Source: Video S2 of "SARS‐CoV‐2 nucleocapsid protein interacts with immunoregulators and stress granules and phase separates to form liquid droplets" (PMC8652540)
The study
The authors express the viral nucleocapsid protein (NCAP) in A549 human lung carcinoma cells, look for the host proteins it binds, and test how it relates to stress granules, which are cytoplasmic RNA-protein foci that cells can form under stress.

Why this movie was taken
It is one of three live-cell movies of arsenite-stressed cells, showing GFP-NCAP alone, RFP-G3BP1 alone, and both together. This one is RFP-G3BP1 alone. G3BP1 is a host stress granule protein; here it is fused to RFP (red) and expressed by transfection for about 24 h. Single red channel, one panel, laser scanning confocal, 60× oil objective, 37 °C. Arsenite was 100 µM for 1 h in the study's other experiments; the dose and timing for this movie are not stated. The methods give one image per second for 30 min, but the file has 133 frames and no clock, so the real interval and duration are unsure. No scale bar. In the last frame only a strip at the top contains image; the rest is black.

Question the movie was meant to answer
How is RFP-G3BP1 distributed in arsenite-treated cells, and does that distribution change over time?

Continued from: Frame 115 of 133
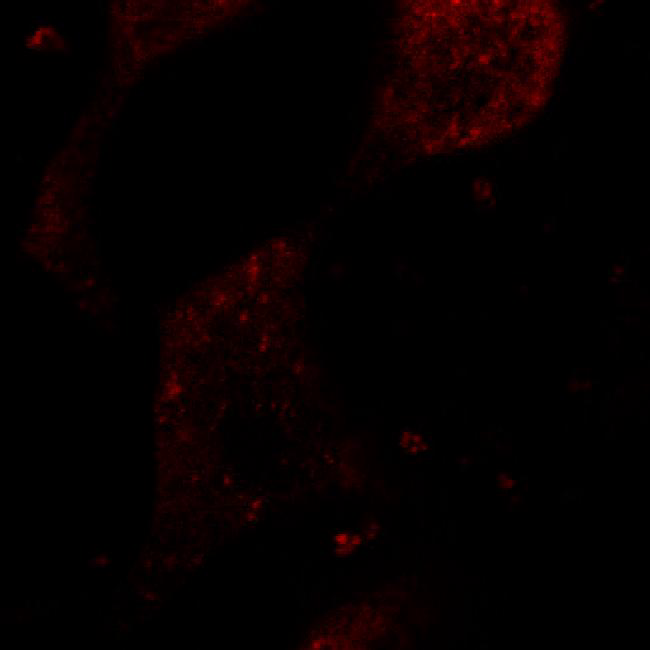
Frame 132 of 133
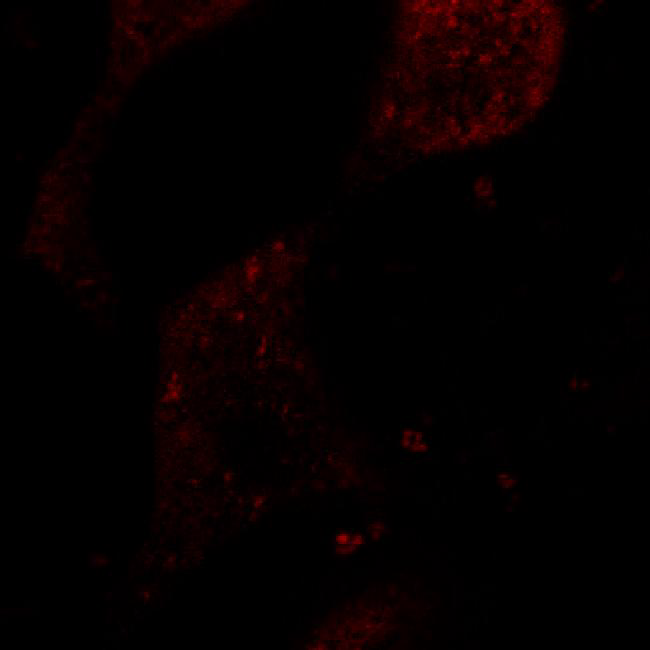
The central cell reaches the end of the usable recording with its assemblies largely intact: RFP contrast is far below the start, but GFP-NCAP foci keep nearly theirs. The movie therefore shows a maintained punctate state with local movement, not a wave of assembly or clearance. The focus that travelled from the tip is still parked on the upper edge, and the angular cluster below it remains separate. The V-shaped cluster shows branched spots at frame 132, no brighter than at frame 115, and NCAP still marks a group of small foci there, so it persists without rounding up. Two foci below the presumed nucleus look like one slanted body in RFP, but NCAP keeps them apart, so they have not fused.

The new focus beside the nucleus brightens to about frame 123 and then weakens slightly. In the rounder neighbour, another compact focus emerges near the base of its tapering process around frames 123 to 126, then weakens by 132. Both appear in NCAP too, so they are real; granules passing through the section are likelier than ones forming and dissolving so quickly, but either is possible. The process fades only in RFP.

Without a pre-stress image, arsenite-induced granules still cannot be distinguished from assemblies driven by overexpressed G3BP1 or by NCAP.

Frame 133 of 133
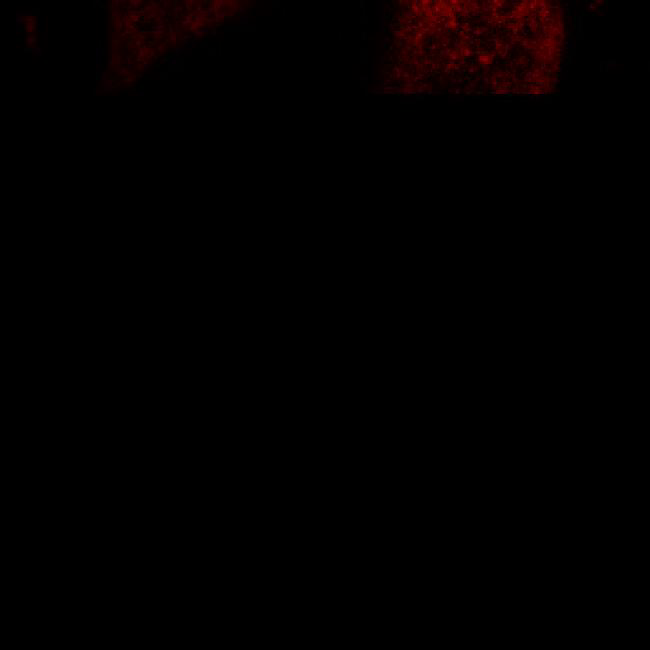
The two cells caught in this last partial scan still hold G3BP1 in the same crowded pattern, so nothing here suggests that the assemblies dissolve at the end. The scan stopped early, so the loss of the central cell and of the rounder neighbour's lower part says nothing about their biology. In the part that was recorded, the rounder neighbour keeps its dense foci around signal-poor pockets, and the dimmer outer cell keeps its diffuse, mottled signal. The fine grain differs slightly from frame 132, but no more than in earlier flicker. A spot outside the outer cell brightens, which fits drifting debris or a focus change.

The central cell's final state is therefore the one at frame 132. Across the movie, RFP-G3BP1 stays in lasting cytoplasmic foci above a dilute pool, with local movement but no clear net assembly, clearance or coalescence. Whether arsenite caused those foci, and how quickly their G3BP1 exchanges, remains untested here.

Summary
G3BP1 binds mRNA exposed when stress stalls translation and, in other work, condenses with it into granules that exchange protein with the cytosol. Here RFP-G3BP1 is already punctate at frame 1: foci and irregular clusters sit in a dilute cytoplasmic pool around a dark, probably nuclear, area. Although listed as G3BP1 alone, this is the G3BP1 channel of the cells in the study's GFP-NCAP movie. The two main cells are rich in NCAP, and their main foci contain both proteins.

RFP in the central cell falls by about 70% to frame 53 while NCAP barely changes, so RFP bleaches. Two jumps, at frames 54–61 and 99–103, raise every cell and the spots outside them but leave NCAP unchanged. They are probably stronger RFP excitation or detection, with no change in G3BP1. RFP foci lose contrast, whereas NCAP foci keep about 95% of theirs, so the assemblies are largely maintained. One focus runs inward from the central cell's tip at frames 86–90, settles by 94 and then parks. The V-shaped cluster creeps along the edge by about its own width and never rounds up. A few foci appear or fade in both proteins. Frame 133 is an incomplete scan. At one image per second the movie lasts about two minutes; if it spans 30 minutes, frames are about 14 seconds apart.

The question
The movie answers partly. Distribution is clear: RFP-G3BP1 forms many cytoplasmic foci above a diffuse pool, largely excluded from the presumed nucleus (frame 1, still visible at 19 and 57). Over time the pattern persists with local movement: no wave of assembly, clearance or proven coalescence appears. Most brightness change is bleaching and detection. Some G3BP1 could still have left foci that NCAP keeps, since RFP contrast fell more than NCAP contrast; uneven bleaching or slight GFP crosstalk would look the same. The movie cannot show that arsenite made these foci, or what G3BP1 does without NCAP. In other work NCAP blocks arsenite granules (PMC8147577) or builds atypical foci with G3BP1 (PMC11510332).

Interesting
First, the V-shaped cluster stays irregular from frame 1 to 132, and by frame 94 NCAP resolves it into several small foci. I am fairly sure these are granules held together without merging, but unsure what holds them. Photobleaching recovery with TIA1 co-labelling would separate viscous condensates from solid aggregates. Acidic lysosomes are less likely, because GFP is quenched there (PMC6961211); LAMP1 labelling would check.

Second, the tip focus runs inward and stops, with G3BP1 and NCAP travelling together while the thin tip stays extended. That excludes tip retraction and suggests motor transport or local flow. My confidence is moderate, because it is one event. Timed z-stacks with labelled microtubules, with and without nocodazole, would test it.

Third, the two cells rich in NCAP are brightest in G3BP1 and most crowded with foci, while the outer cells have little NCAP and show few. G3BP1 dose, NCAP or both may drive condensation; dim foci are also harder to detect. Titrated or endogenously tagged G3BP1, with and without NCAP and arsenite, would separate these. The signal-poor pockets exclude both proteins throughout, so they are probably lasting vacuoles or other organelles; membrane and lipid dyes would identify them.

